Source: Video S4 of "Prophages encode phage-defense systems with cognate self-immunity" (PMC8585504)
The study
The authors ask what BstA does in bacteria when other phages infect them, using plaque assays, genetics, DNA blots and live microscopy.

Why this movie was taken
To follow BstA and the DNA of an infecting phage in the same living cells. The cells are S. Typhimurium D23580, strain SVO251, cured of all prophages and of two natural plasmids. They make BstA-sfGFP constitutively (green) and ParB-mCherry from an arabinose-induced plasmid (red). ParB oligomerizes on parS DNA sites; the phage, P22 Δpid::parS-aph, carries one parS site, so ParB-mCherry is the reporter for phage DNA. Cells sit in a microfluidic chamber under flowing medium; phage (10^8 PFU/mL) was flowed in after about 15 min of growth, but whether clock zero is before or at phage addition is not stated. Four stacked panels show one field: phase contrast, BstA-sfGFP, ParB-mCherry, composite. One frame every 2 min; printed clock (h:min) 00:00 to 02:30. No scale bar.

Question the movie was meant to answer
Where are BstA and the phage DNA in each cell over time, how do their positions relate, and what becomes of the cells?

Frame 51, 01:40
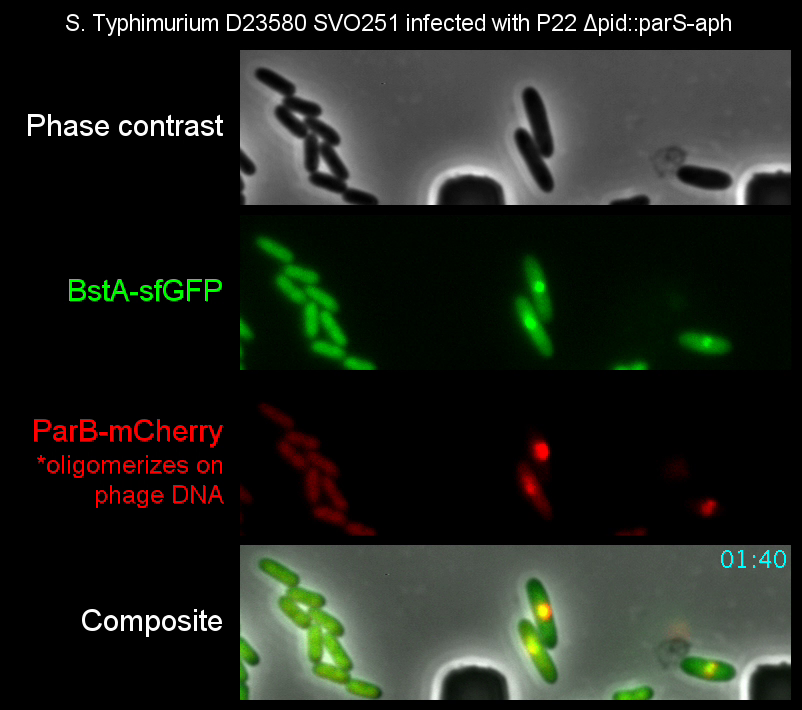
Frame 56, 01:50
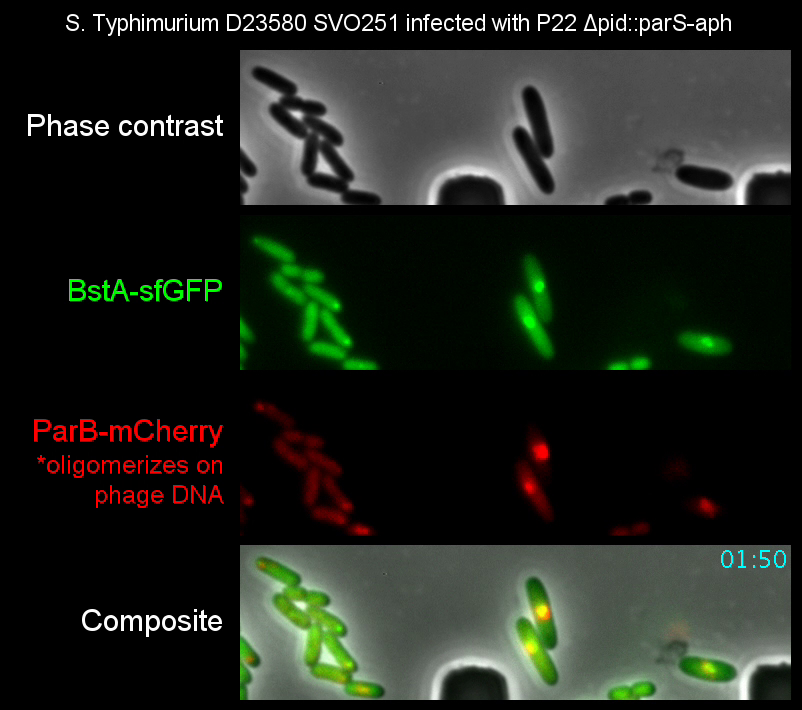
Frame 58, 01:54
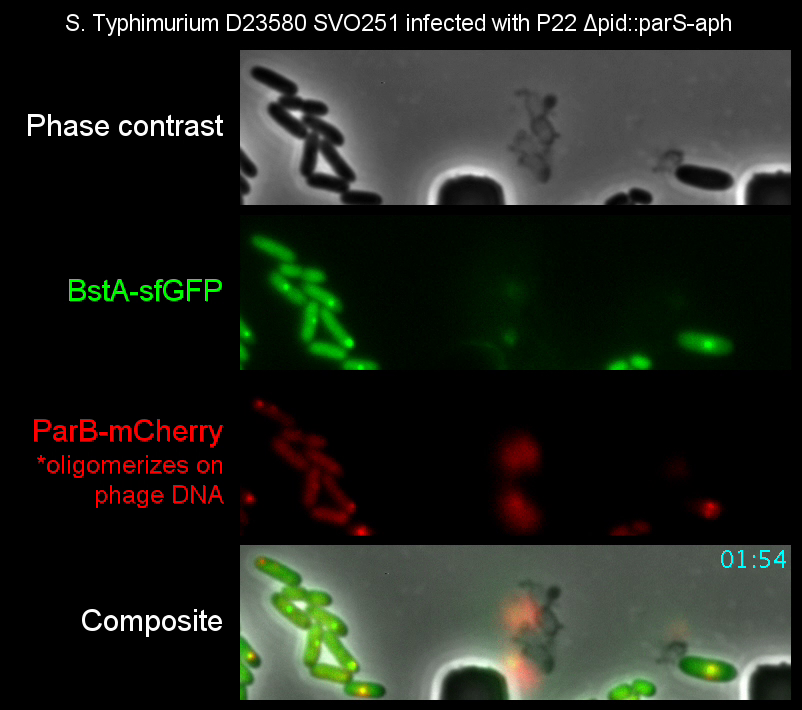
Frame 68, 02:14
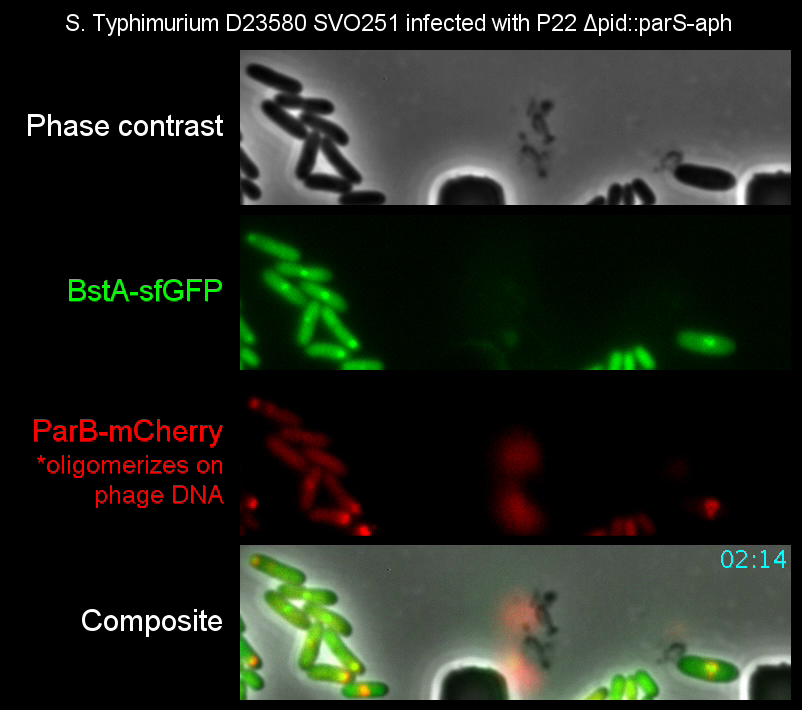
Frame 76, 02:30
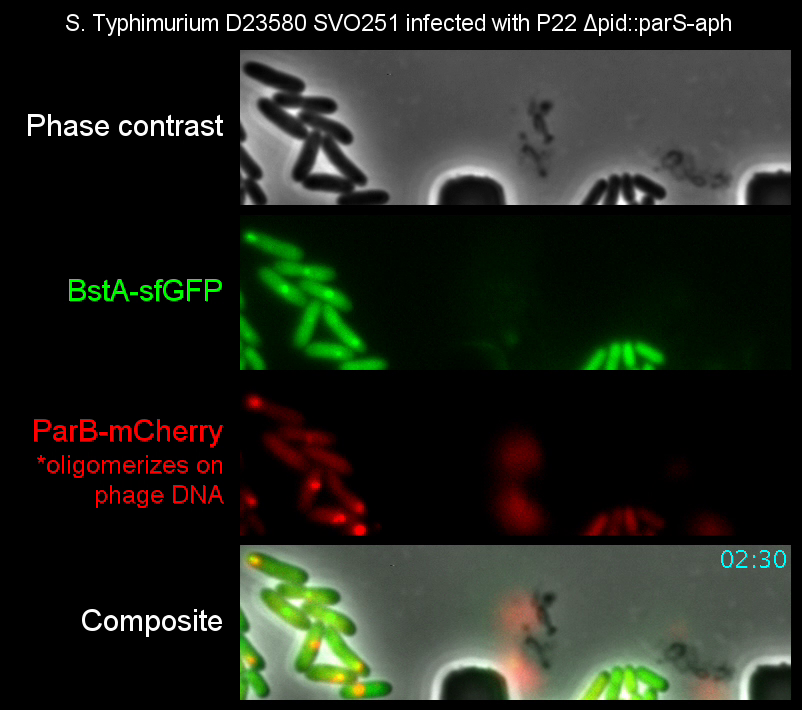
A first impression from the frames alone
BstA foci with little or no ParB enrichment, one of them preceding a ParB focus. Seen: from 01:46-01:54 compact BstA spots appear in several cells where ParB is only diffuse. In one inner cell the BstA spot comes first and ParB follows by about 02:00. This reverses the order in the early hosts. Inference: BstA may mark DNA not yet loaded with ParB, phage DNA lacking parS (recombinants or transducing particles), a replication-associated host structure, or an assembly of BstA itself. ParB detection is weaker against a diffuse pool, although neighbours with a similar pool show clear ParB foci.

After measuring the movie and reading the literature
Defence-protein spots without the usual phage-DNA mark
In 2 of 13 infected cells scored in one film, the defence protein BstA formed a lasting spot for about 40 minutes with no detectable signal from the viral-DNA marker that normally lies beneath it; why is not known.

The tests that would say what these spots are cannot be run on this video: a second phage-DNA label, a parS-free phage, and phage-free cells of the same age. What follows is a counted description.

BstA makes infected Salmonella die without releasing many phages. The paper argues that BstA goes to replicating phage DNA because its spots overlap ParB-mCherry, which binds parS on the phage. Its text, legend and Fig S3D give one order: ParB, then BstA, overlapping. I scored 13 cells with foci. Three of four early hosts show ParB first; the lower centre host is unclear. Of nine late cells, five have ParB before or within about a frame of BstA, two (B, E) are unclear, and two (C, D) have no detectable ParB.

C holds a BstA spot from 01:52 and D from about 01:46-01:48, both to 02:30. Averaged over their tracks, ParB at the spot is -0.5% +/- 1.4% in C and, from frame 60, +2.8% +/- 1.4% in D, against +4.5% +/- 2.6% in the same cells before foci. Cell F gives +62%; weak injected spots give about +10-12%. No displaced ParB peak is seen. Two limits remain: D's first polar frames are ambiguous between two background choices, and the faint early focus that set my injected spot was seen in frame 17 but not 18.

The reversed order is not established. In E the lead is at most one to three frames, with weak ParB already rising; B probably has weak ParB from the start. The polar triangle site named by the first reader has ParB one frame before BstA.

Cause is untested. Timing with neighbours' infections and the lack of bright foci before phage in Video S3 (its P22 half is noisy) point to infection. I favour phage DNA with too little ParB to see (about 45%), consistent with BstA blocking P22 DNA increase in Fig 6C, though all four early hosts showed ParB despite BstA. Phage lacking parS (20%), host DNA or a BstA assembly (15%), a sensitivity limit (15%) and a dispersed cloud (5%) remain. C and D had not lysed by the end, so their fate is unknown.

Figs 4, 6, S3 and S5 and the text do not describe these exceptions, and my searches found none. The nearest work opened, P22-parS imaging in PMC4697819, has no BstA. What is left as new is small: in one field, 2 of 13 cells depart from the published overlap.

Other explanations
(1) Phage DNA lacking parS, about 20%. For: normal BstA behaviour, no ParB. Against: parS-aph replaces pid, and 2 of 9 needs a sizeable parS-free fraction; stock purity not found in the Methods read. Untested.
(2) BstA on host or transducing DNA, or a stress assembly, about 15%. For: no phage-DNA signal in C and D. Against: timing with neighbours' infections; no bright foci before phage in Video S3, though its P22 half is noisy. Untested by DNA stain.
(3) Display or sensitivity limit, about 15%. For: compressed 8-bit video, red background clipped to zero, brighter diffuse red than in the right-hand hosts, and one early weak focus visible in frame 17 but not 18. Against: injected spots recovered; F clearly positive.
(4) Dispersed ParB cloud as in lytic P22 (PMC4697819), about 5%. Against: no preceding growing focus in C or D.

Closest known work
Nearest: PMC8585504 (source, passages and figures opened): same cells, ParB first and overlap; what is left as new is 2 of 13 cells not following it.
PMC4697819 (passages opened): P22-parS with GFP-ParB; lytic foci grow then disperse, carrier foci are polar; no BstA.
PMC3573128 (passages opened): mCherry-ParB and P22 parS in carrier cells; no BstA.
PMC7393140 (passages opened): in lambda, reporters label different DNA populations and the Tet reporter lacks single-DNA sensitivity; same caveat, no defence protein.
PMC10732053 and PMC8575938 (search abstracts only): analogies for triggers and P22 transduction.

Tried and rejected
Channel shift: rejected. Displaced red focus in C or D: none. Single-frame injection at the 0.34 threshold: too weak, even 40 levels rarely crossing it, replaced by averaged profiles. Excess over the brighter flank for E and G: distorted by neighbours or focus offset. B as a clean BstA-first case: dropped. Left-edge onset window: uninformative. Green-channel view of Video S3: uninformative.

